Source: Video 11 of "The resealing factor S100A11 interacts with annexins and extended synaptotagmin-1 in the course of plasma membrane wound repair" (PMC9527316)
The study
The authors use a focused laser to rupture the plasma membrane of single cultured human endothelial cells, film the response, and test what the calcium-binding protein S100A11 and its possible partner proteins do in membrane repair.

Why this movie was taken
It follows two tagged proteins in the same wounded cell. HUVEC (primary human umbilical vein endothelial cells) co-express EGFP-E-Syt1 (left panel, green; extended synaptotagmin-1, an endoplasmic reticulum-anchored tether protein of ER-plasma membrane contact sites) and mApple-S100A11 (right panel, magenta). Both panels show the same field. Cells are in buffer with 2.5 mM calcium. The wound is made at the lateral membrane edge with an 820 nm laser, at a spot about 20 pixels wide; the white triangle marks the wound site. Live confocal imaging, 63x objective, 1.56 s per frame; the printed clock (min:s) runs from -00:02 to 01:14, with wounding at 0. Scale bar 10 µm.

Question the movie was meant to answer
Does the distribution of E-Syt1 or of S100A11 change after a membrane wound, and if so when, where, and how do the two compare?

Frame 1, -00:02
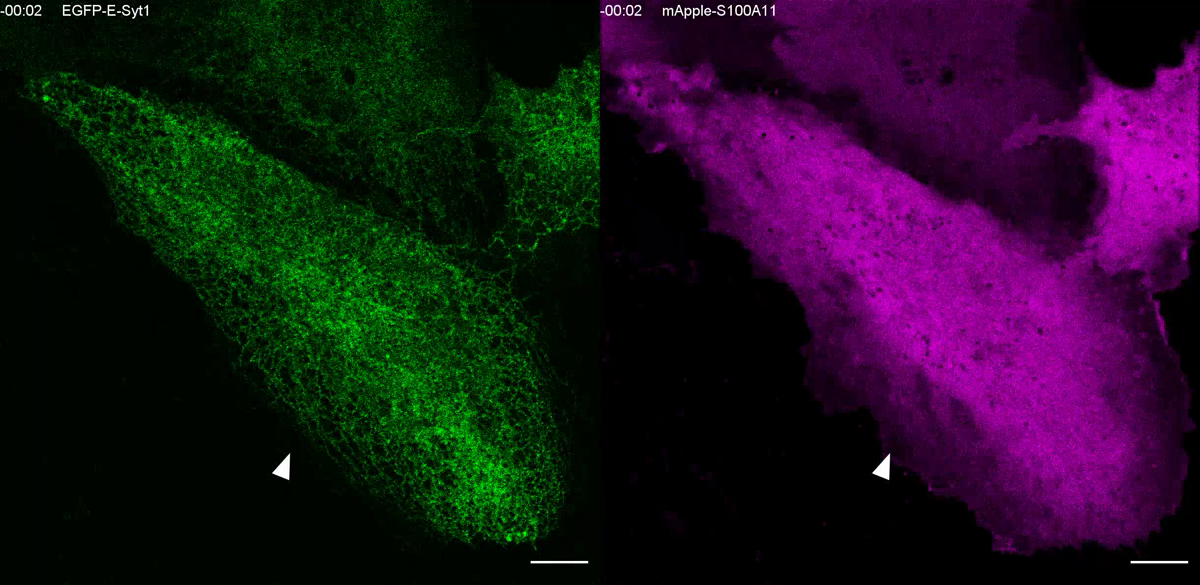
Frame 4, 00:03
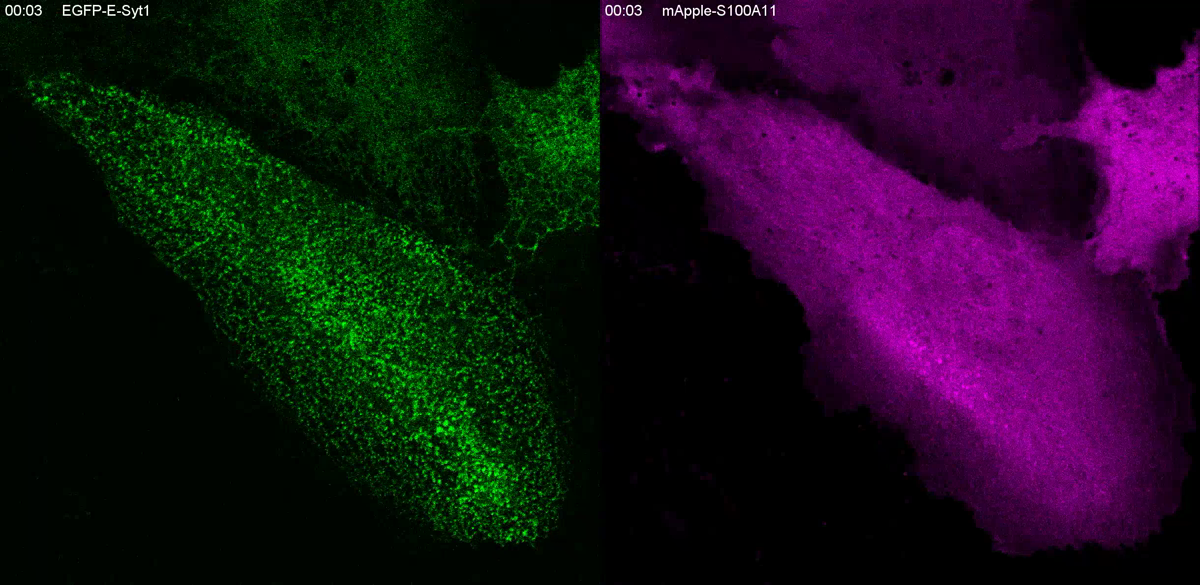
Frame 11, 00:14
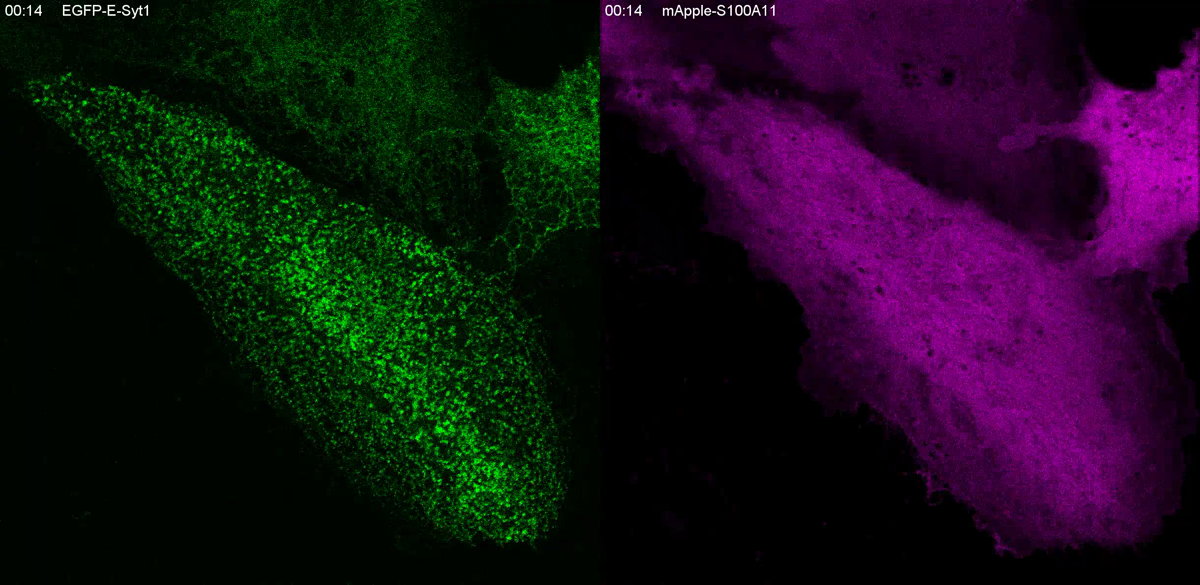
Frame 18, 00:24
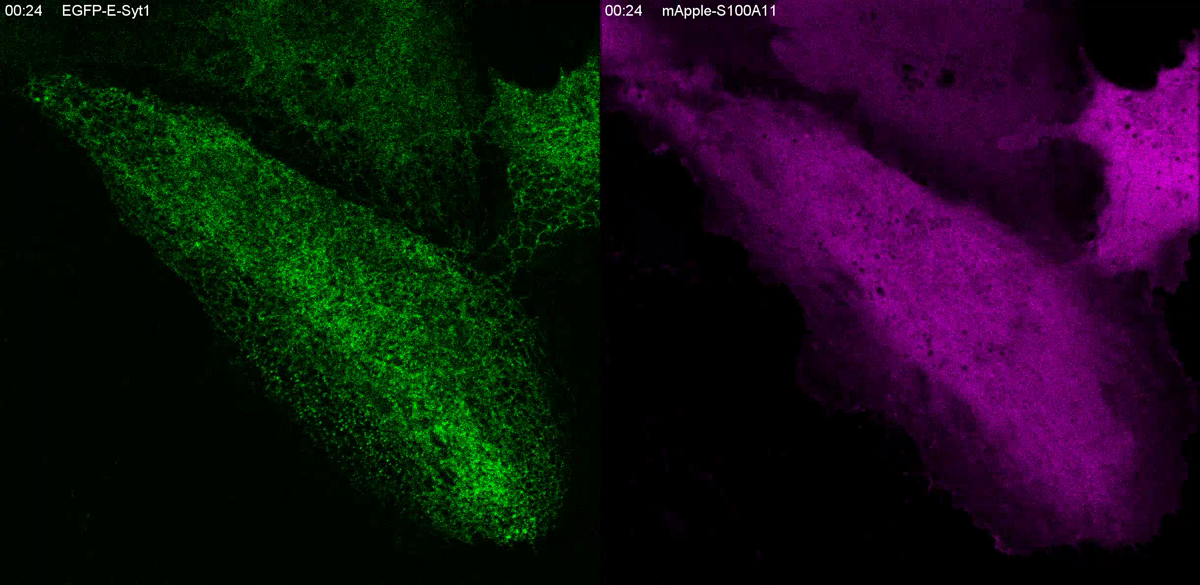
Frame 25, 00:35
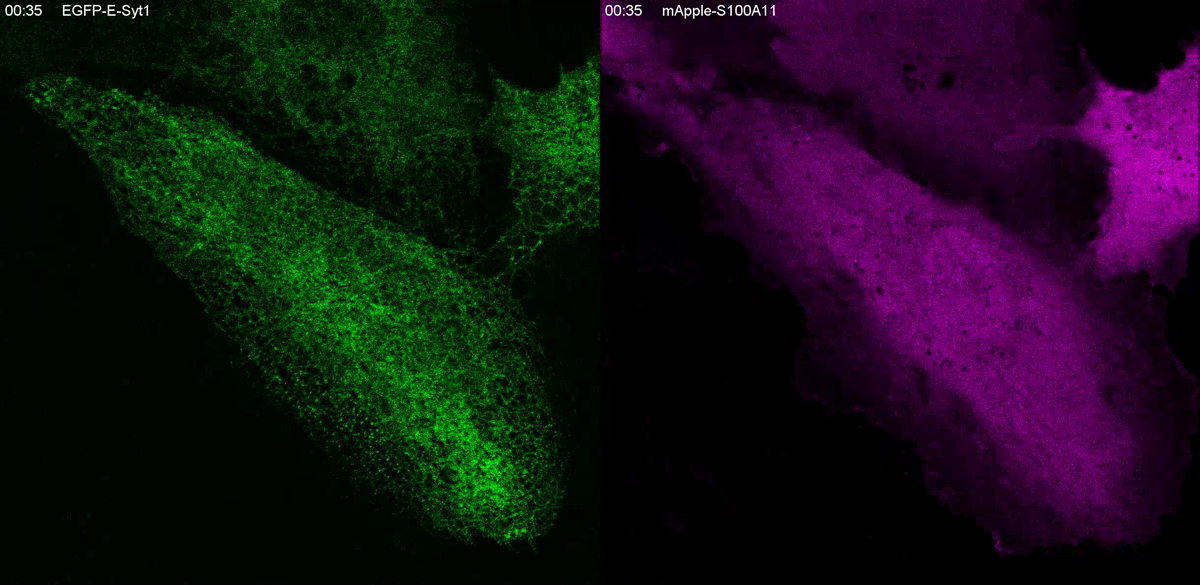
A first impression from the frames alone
Whole-cell, reversible switch of E-Syt1 from ER mesh to puncta after one small edge wound. Frames: the mesh becomes puncta within one or two frames after wounding, even at the tip far from the laser spot, and a connected mesh returns mainly between 00:15 and 00:24. Neighbours keep tubules. Known: both E-Syt1 clustering at contacts and calcium-induced ER fragmentation can look like this. Inference: a local tear seems to trigger a cell-wide ER response, perhaps to supply lipid or limit calcium well beyond the wound. The return within seconds favours contacts over fragmentation.

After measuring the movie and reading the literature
Small wound briefly dots ER tether cell-wide
In the two wounded blood-vessel cells filmed, a small laser wound at one edge made an endoplasmic reticulum tether protein gather into dots across most of the cell within about three seconds and spread back out within about 20-30 seconds, with some dots remaining close to the wound.

What cannot be tested comes first. No calcium dye, ER luminal marker or FRAP accompanies E-Syt1 here, so cause and contact-site identity are inferred, from two cells.

What is seen is solid. E-Syt1 normally marks the endoplasmic reticulum (ER) mesh. After one small edge wound, the mesh turns into dots over most of the cell in 2 of 2 movies. In Video 11, spot contrast rises about 1.3-1.6 fold in all bins beyond 12 µm, with half-rise at 1-3 s, while two neighbours stay flat. Drift is at most 0.2 pixel during the event. Half-return comes at about 19 s; in Video 10 it takes 24-28 s beyond 20 µm.

The first reader's wording is too wide in two ways. Dots reach the farthest tip in Video 11 only; in Video 10 the far rim keeps its tubules at the peak. And return is incomplete near the wound. In Video 11, dots within 12-20 µm stay until the end by skew and self-correlation, although the residual is small and vanishes with a coarser filter. In Video 10, skew and the eye show leftover dots, but self-correlation does not separate them and contrast returns to baseline by about 2.5 min. Far margins in Video 10 do recover, which argues against a plain edge effect; a control matched for edge distance and brightness was not run.

The likely explanation is ordinary for this protein: calcium entering through the wound drives E-Syt1 into ER-plasma membrane contacts. The paper says so and shows no early dots in EGTA and none with the ER-anchored C2C deletion. That mutant is dim, so generalised ER breakage is disfavoured, not excluded; return in tens of seconds also differs from neuronal ER refusion, seen from 20 minutes. The EGTA cell has coarse blobs at 61 s that the text does not mention. A role in lipid supply is untested; the paper itself raises it.

The nearest known result is the source paper. Figure 6A shows this cell dotted at 1.56 and 3.12 s, and Figure S8A at 60.84 s shows recovery with dots left in the wound inset, without comment. The text says dots are more pronounced near the wound; at peak, contrast is not greater there. What remains new is the measured reach, the return time and a tentative near-wound leftover. More cells, an ER marker with FRAP and a calcium dye would settle the last.

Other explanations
1) Reversible Ca2+-induced ER fission (about 12%). The decisive test (luminal marker with FRAP) cannot be run on these files. FOR: would look the same with a membrane-anchored marker; mesh near the wound becomes separate dots. AGAINST: dC2C unchanged with the same anchor, dTM dots without an anchor, return in about 20-30 s, whereas neuronal ER refusion was noted as early as 20 min after blocker (PMC2668765; different cell type). Fission limited to the wound margin is not excluded. 2) Focus or thickness change (<3%): neighbours flat; but green mean does dip 10-20%. 3) Overexpression exaggerates dotting: possible, endogenous E-Syt1 was not imaged. 4) Ca2+-independent clustering: EGTA blobs at 60.84 s, unmentioned in the text, are larger, late and in an unsealed cell; they qualify 'not observed' at late times, not the 3-11 s comparison. 5) Direct laser effect on ER: unlikely, no early dots in EGTA with the same wounding. 6) For the near-wound leftover only: thin margin or low signal. Partial control: far margins in Video 10 return to their own baseline (right rim 0.41->0.46->0.40; bottom rim 0.47->0.55->0.48). A control matched for distance to the edge and for brightness was not run.

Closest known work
Nearest: PMC9527316 (opened), the same movie: same rapid dotting and same Ca2+ and C2C dependence. Left as new: measured reach, return time, and the near-wound leftover, from 2 cells, part of it visible but uncommented in Fig S8A. PMC7387695 (opened, passages): review, E-Syt1 is recruited to ER-PM contacts on Ca2+ rise; no wound. The primary papers it cites (Giordano 2013, Idevall-Hagren 2015) did not come up in the search and were not opened, so published reversal kinetics for E-Syt1 were not compared. PMC6408583 (opened, passages): Ca2+ entry activates E-Syt1 dots at contacts in HEK293; no wound. PMC2668765 (opened, passages): reversible ER fission in neurons with FRAP, far slower; main rival. PMC5100027, PMC11990657 (search abstracts only): plant homologues at ER-PM contacts and membrane integrity.

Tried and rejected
Outward wave of onset: bins increase with distance in Video 11 (1.1 to 3.3 s) and mostly in Video 10 (1.0 to 2.5 s, not raster-corrected), but after raster correction the Video 11 trend is lost at the coarse filter; not claimed. Dotting strongest near the wound at peak: not supported in either movie. S100A11 dots limited to the wound: E-Syt1/S100A11 fine-structure correlation also rises briefly beyond 40 µm (-0.02 to 0.19 at frame 6, 0.03 by frame 12; offset control -0.01 to 0.05), bleed-through not excluded. Near-wound dots lasting 3 min in Video 10: contrast does not support it, only skew and eye. Video 10 neighbour: too dim and its frame 1 value contaminated, not used. In-cell saturation in Video 10 rises to 1.4% at peak, so its peak contrast is slightly clipped.

